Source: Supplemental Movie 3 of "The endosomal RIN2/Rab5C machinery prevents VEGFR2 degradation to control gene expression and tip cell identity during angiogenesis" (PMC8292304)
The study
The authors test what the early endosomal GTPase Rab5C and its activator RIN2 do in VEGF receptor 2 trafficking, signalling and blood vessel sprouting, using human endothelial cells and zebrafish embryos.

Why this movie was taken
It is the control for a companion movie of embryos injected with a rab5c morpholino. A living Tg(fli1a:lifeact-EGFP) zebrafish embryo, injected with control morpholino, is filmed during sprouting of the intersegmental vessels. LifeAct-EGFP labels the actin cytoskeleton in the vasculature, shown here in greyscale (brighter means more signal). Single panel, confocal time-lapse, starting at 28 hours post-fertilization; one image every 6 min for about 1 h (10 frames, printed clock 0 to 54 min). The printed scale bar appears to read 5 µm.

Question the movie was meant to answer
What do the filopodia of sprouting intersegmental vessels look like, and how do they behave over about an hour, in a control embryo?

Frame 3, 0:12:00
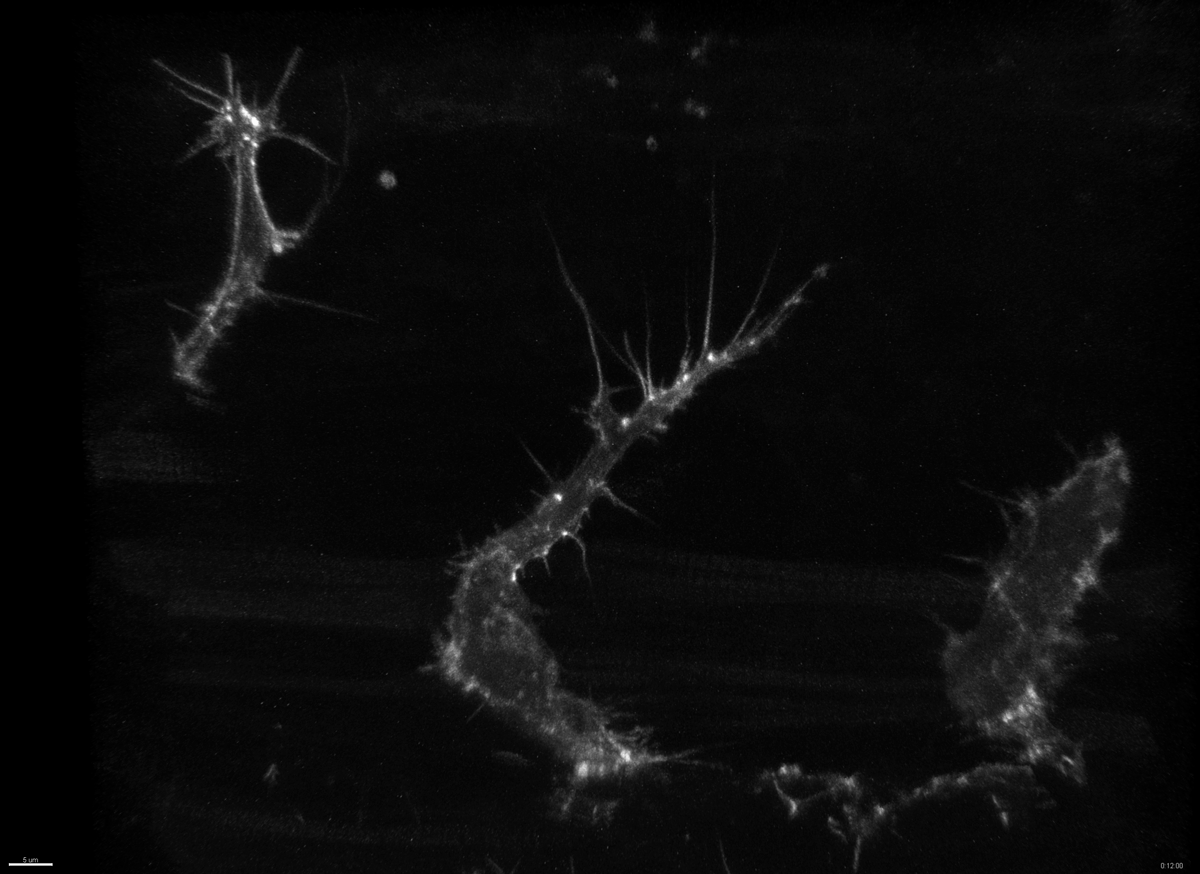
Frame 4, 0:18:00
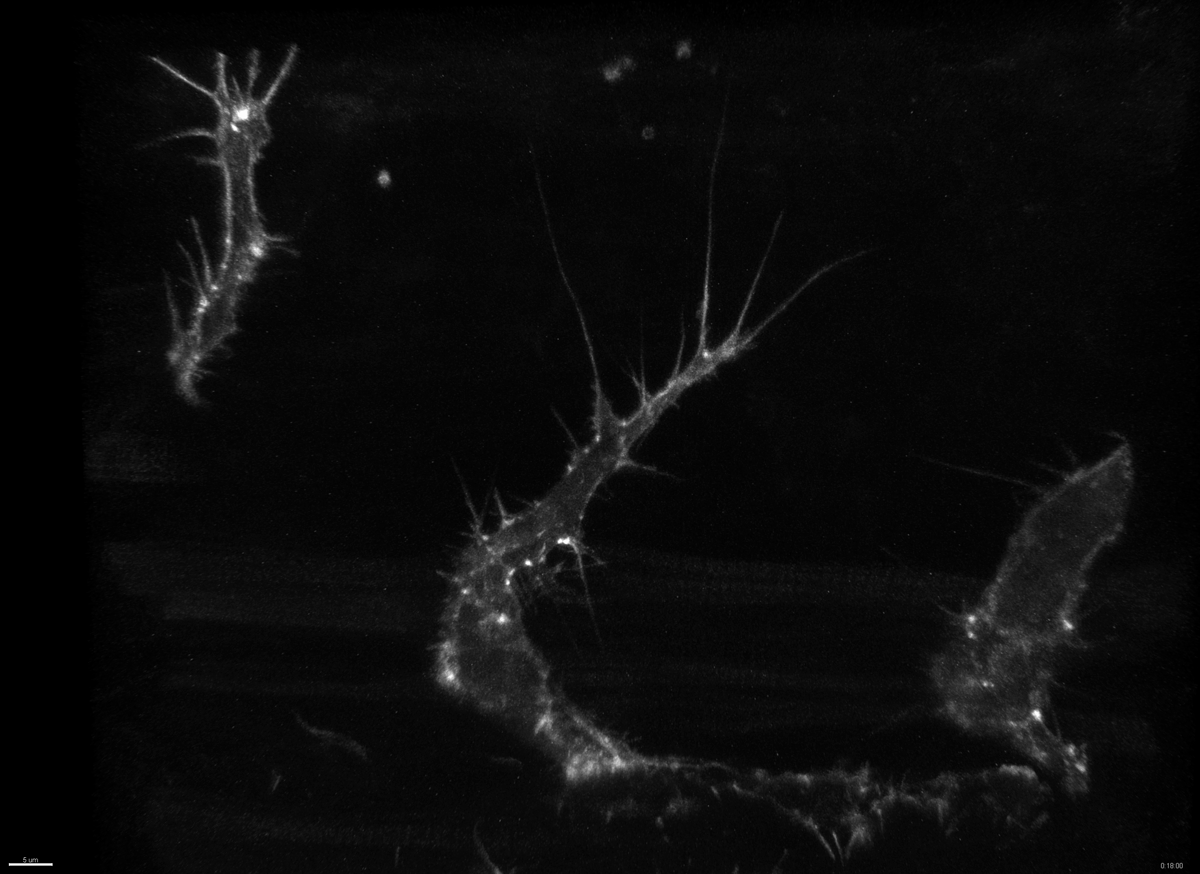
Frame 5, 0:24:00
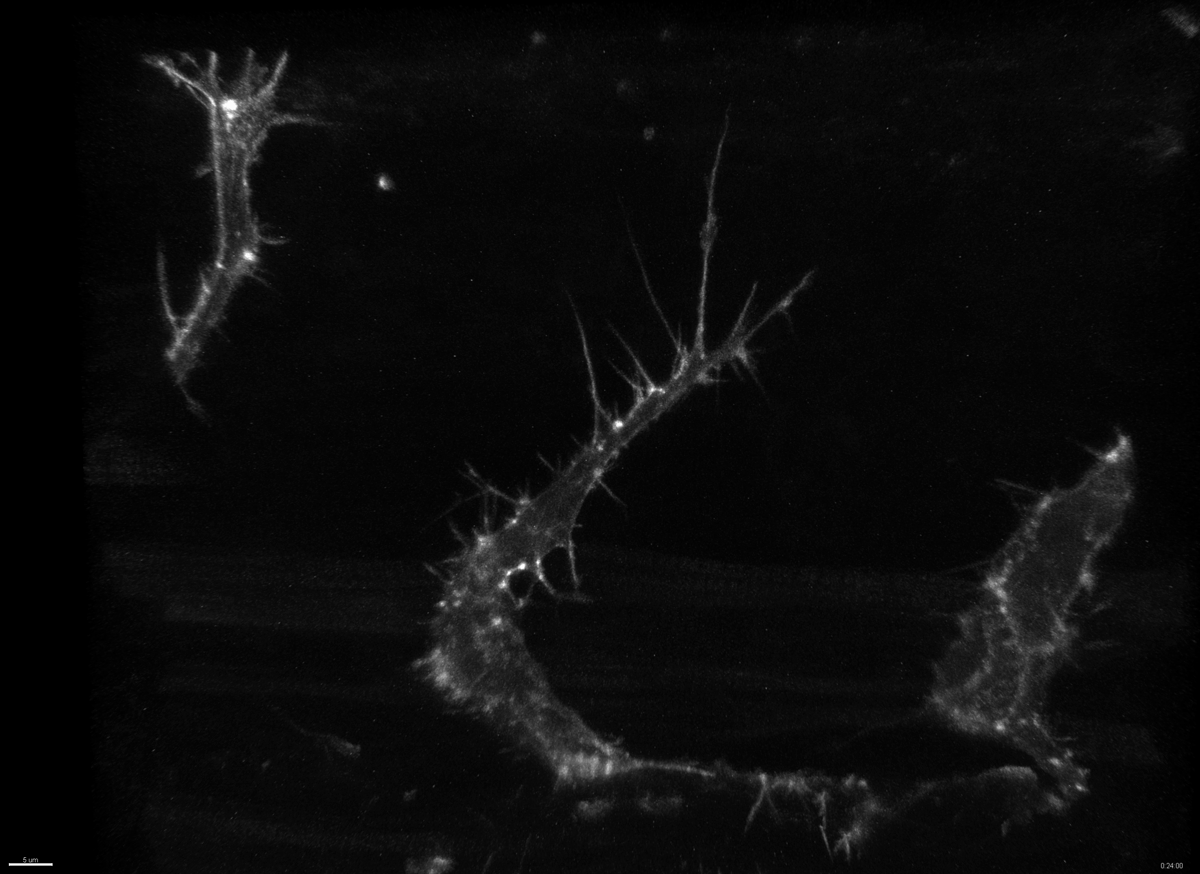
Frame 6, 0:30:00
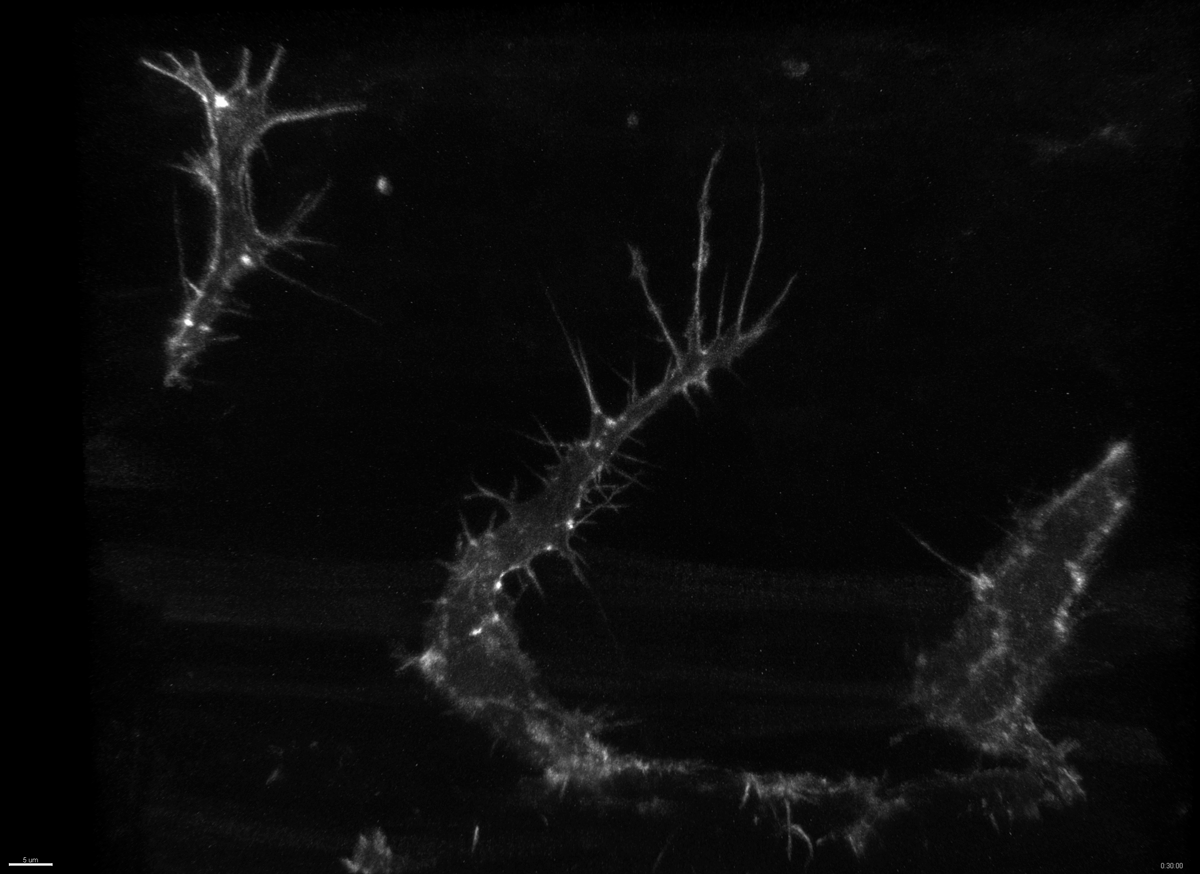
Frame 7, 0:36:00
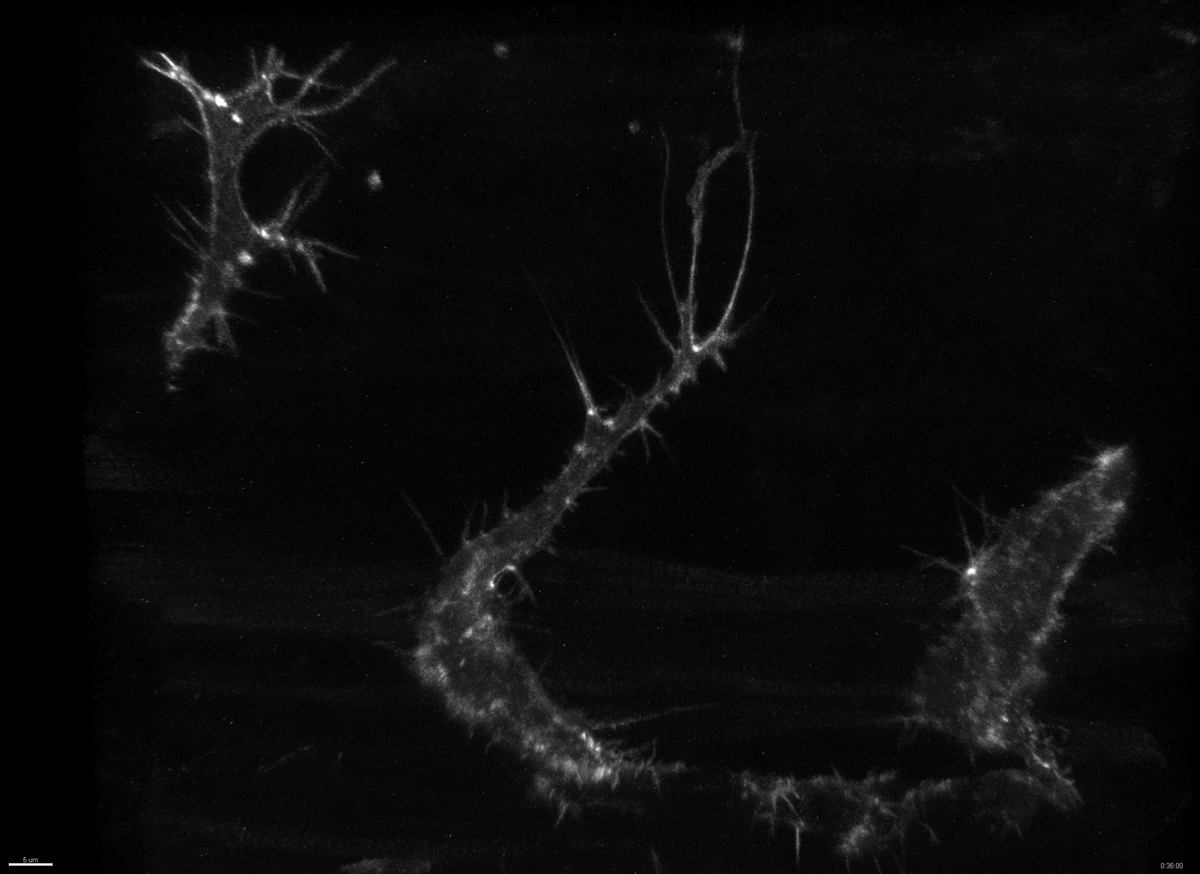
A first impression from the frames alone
A new branch regrows almost exactly where the discarded arm withdrew, beside a stationary actin spot. Seen: the arm that is actin-rich at 0 min shrinks to a stub by 12 min and is gone by 18 min. A bright actin spot then stays on the shaft from 18 to 54 min. Relative to the isolated fluorescent speck that drifts with the embryo, the spot moves by no more than about 1 to 2 µm by my rough reading. At 30 to 36 min a new actin-studded branch emerges about 2 to 3 µm from the spot, within about 1 to 2 µm of where the old stub ended. It is pruned and rebuilt through 54 min. Known: endothelial filopodia are generally described as transient and exploratory. Inference: the cell may retain a local memory of a withdrawn branch, such as an adhesion, a polarity or formin cluster, or a receptor or endosome hub, that licenses regrowth. An external feature at that position could do the same.

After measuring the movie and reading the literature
Shrunken vessel-cell side arm re-expands where it shrank
In one cell of one zebrafish embryo, a side arm of a sprouting vessel shrank over 18 minutes to a couple of fine filopodia and then expanded again at nearly the same place; because fine protrusions were seen there in both intermediate frames, this looks like partial shrinkage and renewed growth, and nothing in the movie tests whether the cell 'remembers' the site.

This is one event in one cell of one embryo. The memory idea needs three-dimensional data, faster imaging, adhesion or receptor markers, ablation of the spot, and many retracted arms. None of these exists here, so cause is untested.

What is seen is clear enough. At 0 min the upper-left endothelial cell carries a thick side arm ending in a saturated actin bulb; by 12 min it is a stub. A compact LifeAct spot then sits on the shaft until 54 min, scattering 0.45-0.68 µm rms in two registrations. From 30 min a fan of filopodia forms a new arm whose hand-marked base lies 0.1-2.1 µm from the old stub.

The proposed gap is not there. At 18 min two filopodia stand at the stub's height (peaks 74 and 38 over a background of 10), and at 24 min one hooked filopodium does (58 over 10). The simplest account is one protrusion that shrank to a tuft and expanded again. Individual filopodia may have turned over between frames; cultured ones live about 4 min.

How solid is that continuity? Over 24 analysis settings, the stub's height is occupied in 4-7 of the 7 later frames, with shuffle p from 0.001 to 0.079. The 24 min frame is always occupied. The 18 min frame is missed in 8 of 24 settings, so there the claim rests on the direct profile. The site was also picked after viewing, and 2-20% of right-edge positions score as high. Across whole edges, reuse is mixed: above chance at some lags on this cell's right side, never on its left, and clearer on the left than the right of one rab5c-morphant sprout.

The spot is not the root of the new arm. From 30 min they are 3.1-4.5 µm apart, and a second spot in the same cell is just as still (0.51 µm rms). Linked by nearest peak, the spot starts in the arm and moves inward about 2 µm per interval before parking, which suggests leftover arm actin. That link is inferred.

None of the 3 other movies opened showed such an event, and only 1 is comparable. The paper's Fig. 5c shows a matching still, unmarked, and its text mentions only shorter filopodia after Rab5c loss. The nearest known result is in fly dendrites, where actin blobs leave retracting branches, stall, and mark new branch sites (PMC6168249). What is left as new is one endothelial example with no causal test. Distances carry about 25% scale uncertainty.

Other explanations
1. External or tissue cue at that height (about 12%; could also act together with the main reading). FOR: base fixed in the tissue frame within about 2 µm; left edge shows no such site. AGAINST: nothing visible; only one channel.
2. Chance reuse (about 5%). FOR: n=1, site picked after viewing, 2-20% of right-edge positions are as often occupied, p up to 0.079 in one setting. AGAINST: p is 0.05 or less in 22 of 24 settings, though that shuffle treats frames as independent, so it rejects random placement per frame and not simple persistence.
3. Intrinsic memory of a lost branch: adhesion, formin or endosome hub at the spot (about 6%). FOR: spot persists at least 36 min nearby. AGAINST: protrusions are visible in both gap frames; spot is 3-4.5 µm from the branch base; a second parked spot exists; no marker.
4. Projection artefact, the new branch at another depth (about 5%): cannot be excluded from a projection.

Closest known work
NEAREST: PMC6168249 (opened, passages), 'Actin blobs prefigure dendrite branching sites', Drosophila neurons. Same: LifeAct blobs leave a retracting branch, stall, and a new branch emerges (Fig. 2B); 83% of 53 new branches had a blob there beforehand. Differs: neurons; blob is at the branching site and precedes the branch by about 2 min; here the spot is 3-4.5 µm from the branch base, lasts at least 36 min, and the site still bore filopodia. LEFT AS NEW: only a single endothelial example of an inward-moving, then parked actin spot near a re-expanding arm, with no causal link shown.
PMC7934951 (opened, passages): endothelial filopodia retract in bursts to the nearest adhesion; no regrowth of an arm at a former site in the passages read.
PMC8910162 (opened, passages): LifeAct HUVEC filopodial lengths and lifetimes; no site-reuse analysis in passages read.
PMC4167701 (abstract opening only): filopodial adhesions mature with local lamellipodial cycles in fibroblasts.
PMC4381785 (abstract opening only): actin patches seed neuronal filopodia.
PMC4507007 (abstract opening only): DOCK4 and lateral endothelial filopodia.

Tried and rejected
The first segmentation lost the lower shaft in frames 7-8 and was redone. An earlier rough estimate that one random branch would land near the stub about 10% of the time was replaced by the occupancy test over 24 settings, which is less kind to chance but also shows that frame 4 is missed in 8 of 24 settings. Spot-causes-branch was rejected because of the 3-4.5 µm offset and a second parked spot. Searches for endothelial branch regrowth at a former site returned no direct match. kdrl:GFP movies judged unsuitable from 6 frames each.

